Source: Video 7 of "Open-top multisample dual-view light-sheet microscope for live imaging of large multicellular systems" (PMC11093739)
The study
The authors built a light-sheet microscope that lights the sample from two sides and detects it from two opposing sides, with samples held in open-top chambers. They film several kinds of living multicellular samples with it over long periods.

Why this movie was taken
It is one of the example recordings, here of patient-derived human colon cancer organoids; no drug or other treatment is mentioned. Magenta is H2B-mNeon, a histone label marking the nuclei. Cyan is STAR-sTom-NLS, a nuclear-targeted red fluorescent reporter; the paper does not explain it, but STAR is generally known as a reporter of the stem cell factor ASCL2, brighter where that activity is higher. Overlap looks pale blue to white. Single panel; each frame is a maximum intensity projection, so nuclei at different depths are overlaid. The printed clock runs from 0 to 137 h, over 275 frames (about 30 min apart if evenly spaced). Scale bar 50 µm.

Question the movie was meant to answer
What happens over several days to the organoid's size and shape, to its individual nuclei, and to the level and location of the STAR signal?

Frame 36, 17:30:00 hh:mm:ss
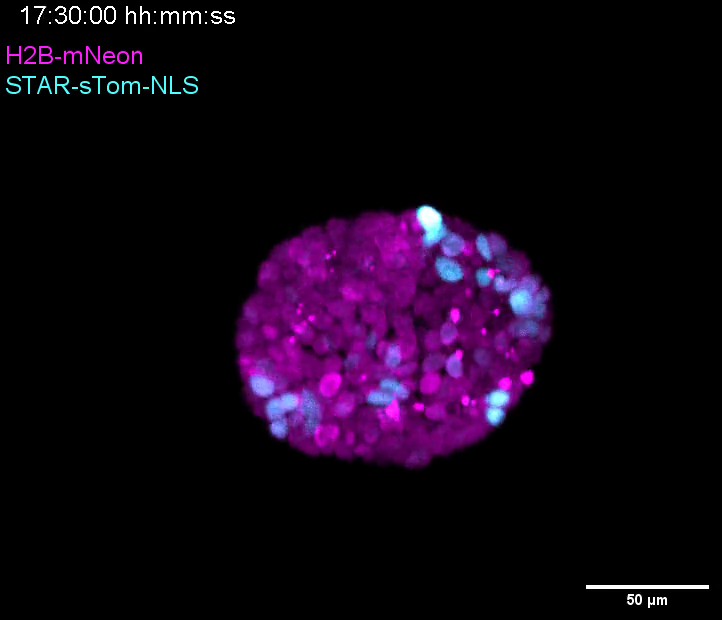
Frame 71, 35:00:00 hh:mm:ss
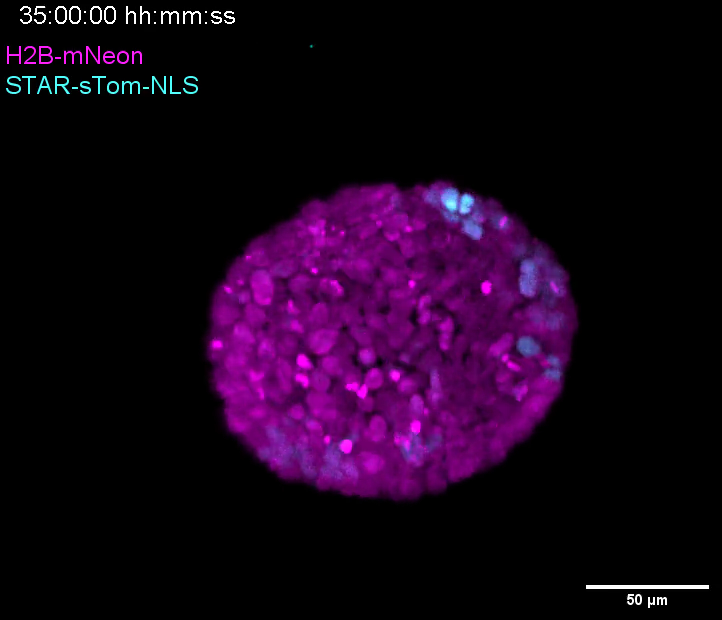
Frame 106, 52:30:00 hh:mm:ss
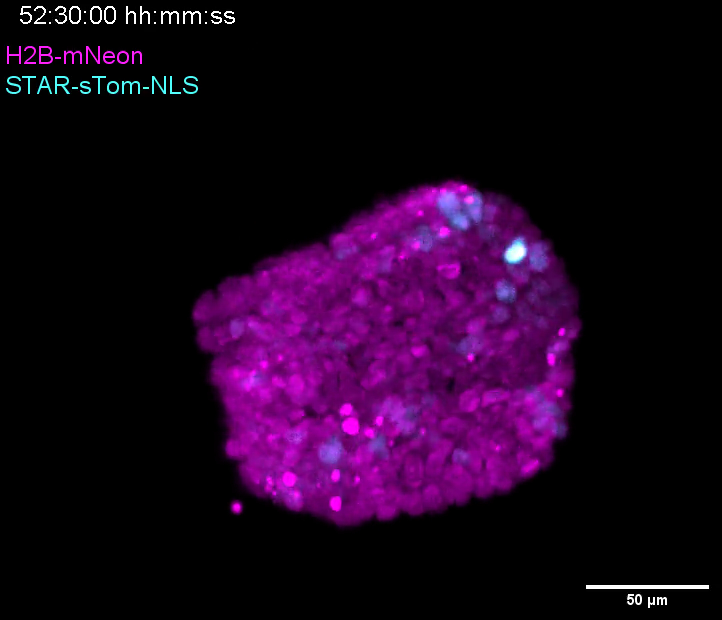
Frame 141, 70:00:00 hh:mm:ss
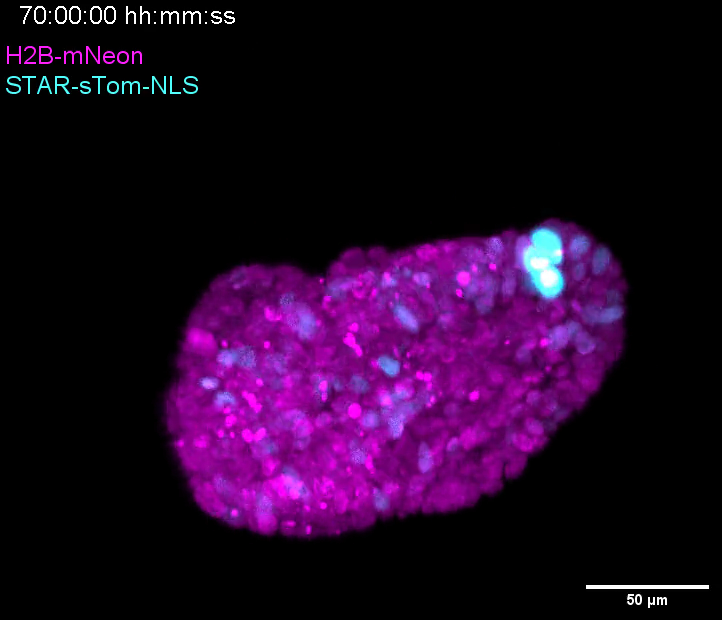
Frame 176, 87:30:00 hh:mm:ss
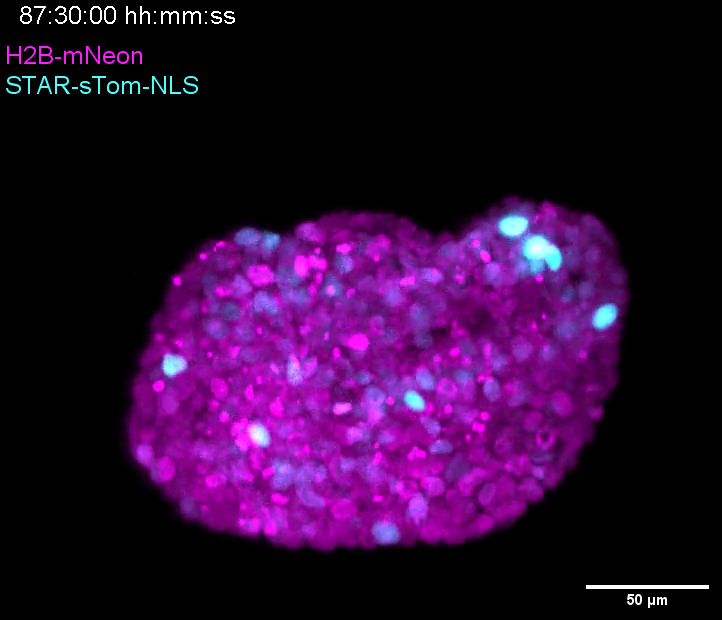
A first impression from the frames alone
Strong ASCL2 activity returns first beside the last surviving STAR patch, as if the position were remembered. Seen: the STAR patch on this flank is the most persistent through the 35 to 45 h trough. The first intense recovery nucleus brightens next to it from about 49 h, and by 70 h a cluster of about three bright nuclei stands in the same region. Known: intestinal stem cell identity responds to local Wnt and contact signals. Inference: the tissue may keep a local niche or a primed low-STAR lineage through the fade, so recovery would not be random. A weaker nucleus that brightens elsewhere from about 46 h argues against exclusive memory.

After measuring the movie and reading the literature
Stem-cell signal returns at several separate sites
In one growing human colon tumour organoid the stem-cell reporter fades and then returns cell by cell; one strong cluster forms near the last surviving bright cells, but the first cell to relight is at the far end, and relighting sites overall are not clearly closer to the old cells than chance.

A remembered position for stem-cell activity is not shown. In one organoid, 7 of 20 brightening events lie in the quadrant of the last bright pair, where 5.9 would be expected from its share of nuclei (p=0.37), and the first nucleus to relight is at the opposite margin. Three tests that the idea needs cannot be run here: 3D lineage, a direct ASCL2 readout, and sister organoids. The only other film of these tumours lacks the STAR channel.

What is seen: mean STAR falls about sixteen-fold by 45 h while projected area nearly triples, then rises as single nuclei relight. Nucleus A, about 15 um from the old pair, climbs from 26 to 173 grey levels between frames 90 and 103 and then saturates. It is separate from the pair, which does not rise with it. Its H2B signal rises too, but only 1.9-fold against 6.7-fold. The later group of three is about two activations plus an apparent division.

Nucleus B comes earlier. It emerges from near-black tissue at frames 89-91, about 119 um from the pair, passes the same threshold an hour before A and is at least as bright until frame 98. A third, C, lights near the middle from frame 109. Of four activations checked frame by frame, two are on the old flank and two are not.

Some measurements favour the first reader. Events are nearer the old pair than random nuclei (57 against 71 um, p=0.044); the first five are nearer a loosely defined residual patch (p=0.033, but 0.14-0.15 at stricter thresholds); and events sit in STAR-rich surroundings (p=0.006). These treat events as independent. Rotating all events together, which keeps their clustering, removes the effect (14-15% of rotations do as well). With 20 events, about half of them doubtful by eye, a small bias remains possible.

The pair's own history weakens the memory idea. Followed back, this one pair comes from a nucleus that lit at about 5-7 h, while the rest faded, and divided near 22 h. That the brightness then lingers as reporter afterglow is inference, supported by the reporter's protocol but not measured.

Extended Data Figs 5 and 6 show single sections or three time points and skip the trough. Reappearance of stem-like cells from negative ones was already reported in this line. What is left as new is a descriptive, single-organoid record of where and when nuclei relit.

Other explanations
R1. Local niche or positional bias on the right flank. For: A about 15 um from the pair; p=0.044, 0.033 and 0.006 in tests treating events as independent. Against: B first at the far pole; 7 of 20 events v 5.9 expected (p=0.37); rotation test 0.14-0.15; off-flank rank 0.53. About 0.15.

R2. Primed lineage: new bright cells descend from dim STAR cells of the old clusters. For: A rises out of a dim residual field (0.4 um from the threshold-25 patch); B about 10 um from a dim patch. Against: 34% of nuclei are as close as B; C and E125b sit in low-STAR surroundings (ranks 0.15, 0.01). Descent cannot be read from a projection, so untested. About 0.15. Descent of A from the old pair itself is disfavoured (separate nuclei).

R3. Imaging artefact (rotation, depth, gain, overlap). For: A's H2B signal also rises, 94 to 177; a cross-section of such an organoid shows image quality falling with depth in each single view and partly recovered on fusion (Extended Data Fig. 5c,d), so depth changes can alter brightness. Against: A's STAR rises 6.7-fold v 1.9-fold for H2B; tissue red median stays 109-113; the pair does not rise with it. About 0.05 for B, A and C.

R4. Medium renewal every 48 h and ROCK inhibitor withdrawal after 4 days setting the timing. Not testable, since film start relative to plating is not given; says nothing about place; compatible with the main explanation. About 0.05 as the sole cause.

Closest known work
Nearest, PMC7118369 (opened; Fumagalli et al. 2020): same P19bT line with H2B-mNeonGreen and STAR-sTomato-NLS. Lgr5-negative cells seed organoids in which stem-like cells appear in minimal medium, independently of niche factors; intravital imaging of mouse metastases shows negative cells gaining Lgr5-eGFP. Same: stem-like state appearing from negative cells in this system. Different, and what is left as new: a 30-min record, in one organoid, of when and where single nuclei relight (B before A), and that the last bright pair came from one late activation.
PMC7757012 (opened at passages): STAR decay set mainly by fluorescent protein half-life; explains lingering patches; no positional data in the passages read.
PMC7306829 (listed, a check, not opened): Ascl2-dependent dedifferentiation in mouse intestine after injury; different tissue.
Heinz et al. 2022, cited by the source for movieSTAR, not found in open PMC, not read. Oost et al. 2018, original STAR paper, not found as open text. Either could contain similar recordings.

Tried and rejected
(1) A descends from the old pair: disfavoured, separate nuclei at frames 94-104. (2) A is the first return: rejected, B precedes it. (3) Global gain change: rejected for frames 90-103; a step near frames 232-235 lies outside the window. (4) The flank has more events than its share of nuclei: 7 of 20 v 5.9, not shown. (5) STAR-rich surroundings of events (p=0.006): not significant once clustering is kept by rotation (0.14). (6) Asymmetric sister of A at frames 97-99: two neighbours behave differently, no clear mitosis, not claimed. (7) Automatic tracks: lost A and swapped B at frames 105-108; about half of the 20 events look weak or doubtful by eye. (8) Flow propagation checked only by eye and poor after about frame 112. Not run: 3D tracking, sister organoids, fit of the pair's fade to division-halving (clipped signal, crowded projection).

